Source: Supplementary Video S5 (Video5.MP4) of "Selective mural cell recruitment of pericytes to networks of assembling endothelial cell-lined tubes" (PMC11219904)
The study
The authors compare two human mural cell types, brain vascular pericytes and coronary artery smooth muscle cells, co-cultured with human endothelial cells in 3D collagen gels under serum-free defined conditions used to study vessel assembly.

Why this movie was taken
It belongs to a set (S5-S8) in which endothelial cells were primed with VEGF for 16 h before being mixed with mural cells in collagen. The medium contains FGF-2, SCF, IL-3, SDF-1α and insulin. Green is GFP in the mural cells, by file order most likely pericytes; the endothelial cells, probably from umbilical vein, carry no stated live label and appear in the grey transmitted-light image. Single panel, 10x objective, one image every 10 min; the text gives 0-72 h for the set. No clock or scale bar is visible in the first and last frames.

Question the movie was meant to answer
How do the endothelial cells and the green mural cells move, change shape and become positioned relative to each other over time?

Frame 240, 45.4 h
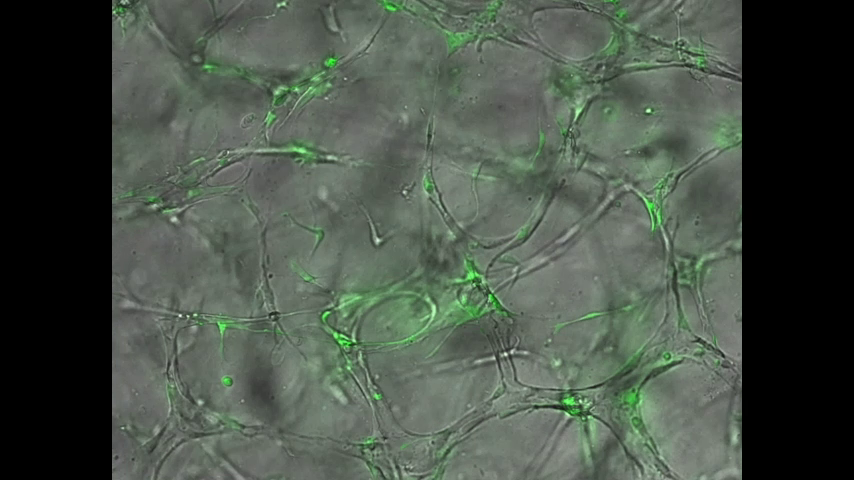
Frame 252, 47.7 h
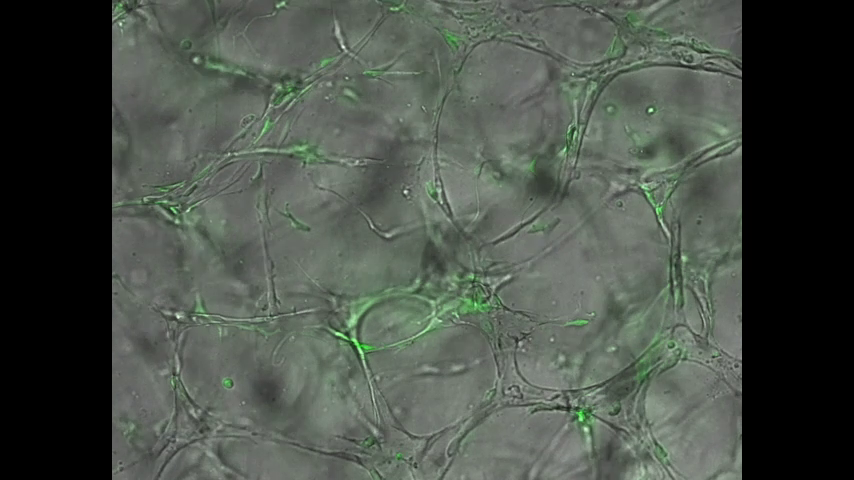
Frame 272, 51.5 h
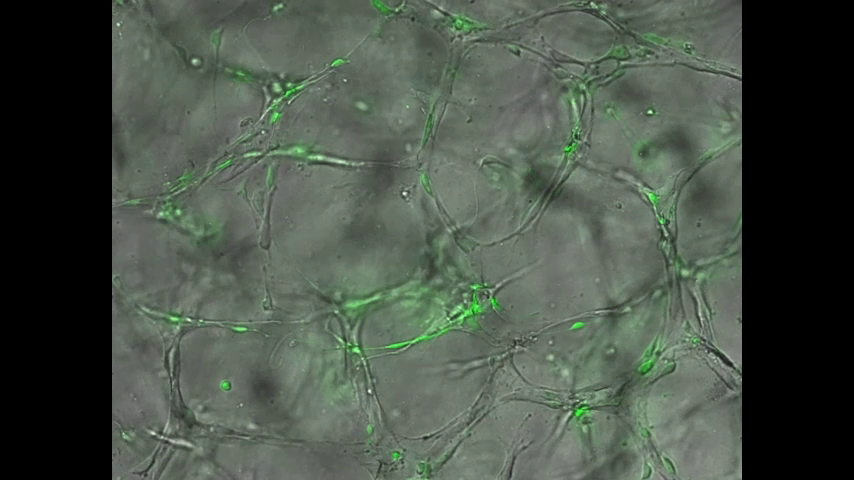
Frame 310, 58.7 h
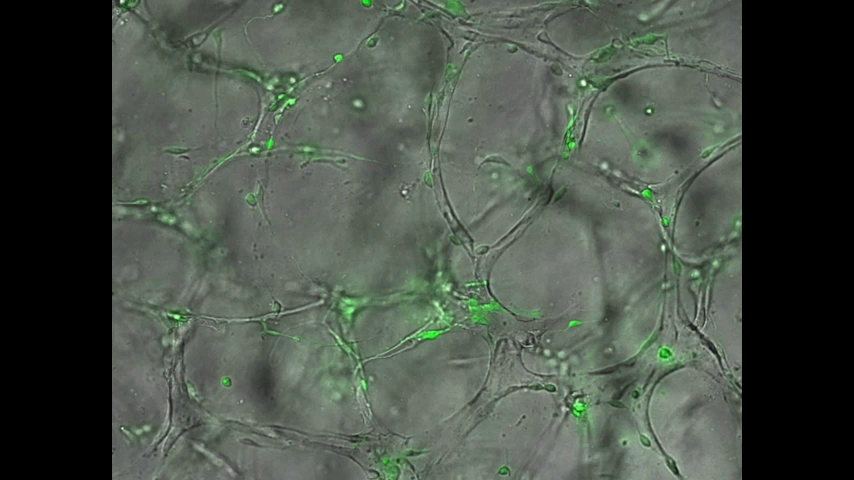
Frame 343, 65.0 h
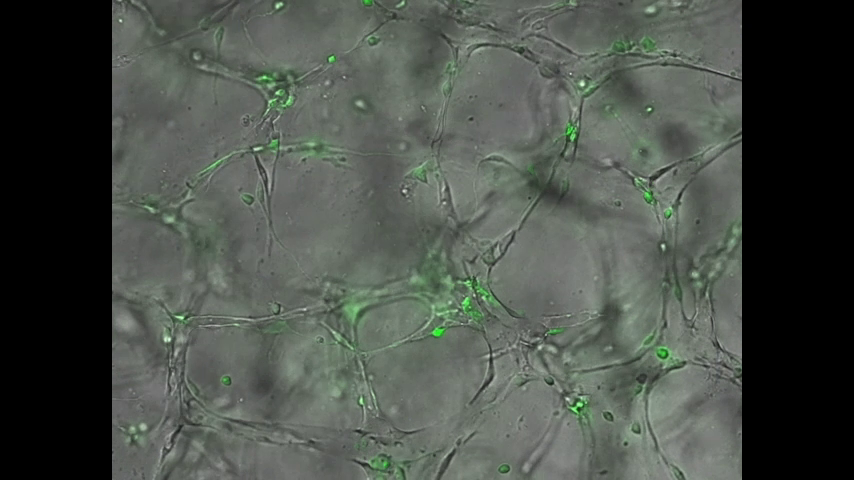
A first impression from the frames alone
A departing mural cell may lay the track for a later endothelial link. Seen: a GFP cell leaves the arch after about 43.9 h toward the upper left, trailing a thread. A fine straight line remains along much of that path at 47-55 h. From about 63 h a thin process from the left-hand strand runs along nearly the same line, and by 72 h it appears to reach the ring's left apex rather than the old arm's base on the lower-left strand. Known: the usual order in such cultures is that endothelial cells make tunnels and pericytes then enter them. Inference: here the order may be reversed, with a mural thread, aligned fibre or narrow track guiding the endothelium hours later. Chance overlap in projection and weak mural labelling of the later process are alternatives.

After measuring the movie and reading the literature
Late vessel link is probably a pericyte bridge
In one case, a green support cell left a vessel cord trailing a thin thread, and hours later a process joined that thread to the next cord; the process comes from a green cell, probably the same one, so the link is more likely a support-cell bridge than a new vessel following a track.

This is one event in one movie, without an endothelial label, depth or a matrix image. The reader's sequence is real; the endothelial reading is not supported.

Near 44 h a green mural cell leaves the ring-shaped cord, crosses the gel and settles on the neighbouring strand with its tail pointing back. Before the crossing no line can be detected in its path. Afterwards a fine line exceeds random controls in 10 of 14 windows to 72 h, is borderline in one and is missed in three; a second test passes in only 6 of 14. The thread is therefore long-lived but intermittently detected.

The process said to appear from 63 h is older than that. Its tip is already near its final place by frame 276, and its later course lies within about 2 px of the departed cell's tail at frames 245-246. What changes near 63 h is the gap between tail and thread: empty in 9 of 9 windows before, filled in 4 of 4 after.

The process tapers from a spindle body with a green peak of its own in most late windows, separate from its bright neighbour. Following the three green cells that meet at frames 256-266, exclusion points to the departed cell, with some risk of a swap. The process and thread are hardly green, which counts against a mural origin only weakly, because another green cell's thin process fades equally.

An unlabelled process does descend beside the mural one after about frame 338, but it is not seen to enter the thread. The older unlabelled shaft had already withdrawn.

I conclude that the link is probably a mural bridge (75%), and more likely than not built by the departed cell (60%). Whether it is a lasting tether, a regrown process or re-entry into a track in the matrix is untested: the empty gap speaks against a visible tether, and focus could hide one. I make no claim about how often this happens. None of three other movies showed the full sequence, inspection was partial, and the tracking count could not settle it.

The source paper's figures for this experiment and its summary scheme report recruitment, tube size and matrix, not this. The same laboratory has described pericytes leaving one tube for another, and pericyte bridges, with proposed guidance of vessels, are known in brain. What remains new is one filmed order of events.

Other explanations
1. ENDOTHELIUM FOLLOWS A MURAL TRACK (the reader's idea), about 10%. For: an unlabelled thick process (green -3.5 against background -3.3 at 366-380) descends beside the mural process after about frame 338. Against: 0 of 1 events show it entering the thread segment; it stops near y 225-235; the old shaft itself withdrew at 264-284; the spanning process was already there by 276.
2. MATRIX TRACK OR ALIGNED FIBRE re-entered by a mural process rather than a persistent tether: about 25%, overlapping with the main explanation. For: empty gap in 9 of 9 windows, no thread green. Against: the tail course is unchanged before and after. Untested: collagen reflection.
3. CHANCE OVERLAP IN PROJECTION, about 8%. Against: chance-level fit before departure, 0-6 px extrapolation, smooth join. For: the dark and bright halves suggest different focal heights and there is no z-stack; the line is missing in 3 of 14 windows.
4. ANOTHER GFP CELL makes the late process, about 15-20%. Identity is least secure at frames 257-264. Against: tail course coincides within 2 px.
5. ARTEFACT, under 3%: drift is too small and the line recurs on both sides of the 265-266 step.

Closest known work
Nearest: PMC9441561 (opened in passages), same laboratory's review: 'occasional pericytes were observed migrating in between tubes and leaving one tube and ending up along another tube surface' in real-time movies. Same: the crossing. Differs: no thread or bridge in the passages read.
PMC12321763 (opened in passages): bridging pericytes whose detached processes span capillaries, with proposed origins in migration or regression and a proposed role as guides for angiogenesis. Same: structure and both ideas. Differs: central nervous system; no live formation in the passages read.
PMC6173884 (opened in passages): pericyte nanotubes bridge vessels in fixed fetal cortex and glioblastoma and are proposed to guide collateralisation. Differs: fixed tissue.
PMC6770602 (opened in passages): live pericyte and endothelial movement in aortic explants; no trails in those passages.
Abstract only: PMC8956187 (single cells make their own guidance cues), PMC8484481 (collagen fibres guide capillaries), PMC9786993 (retraction fibres).
Left as new: one filmed order of events, crossing, then thread, then bridge, in a collagen co-culture.

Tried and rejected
Signed-ridge kymograph: too noisy for the thread. Row fits without controls: replaced by fits with random controls, which removed 3 of 14 windows. Green on thread and process: uninformative. Automatic tracking to count crossings: mixes moves along cords and linking errors, and split the cell of interest at 233-241, so no rate of thread formation can be given; my earlier statement that Video7 cells barely move rests on overview only. Literature searches found no time-lapse of this order; they match open titles and abstracts only. Videos 2, 3, 4 and 8 not opened.

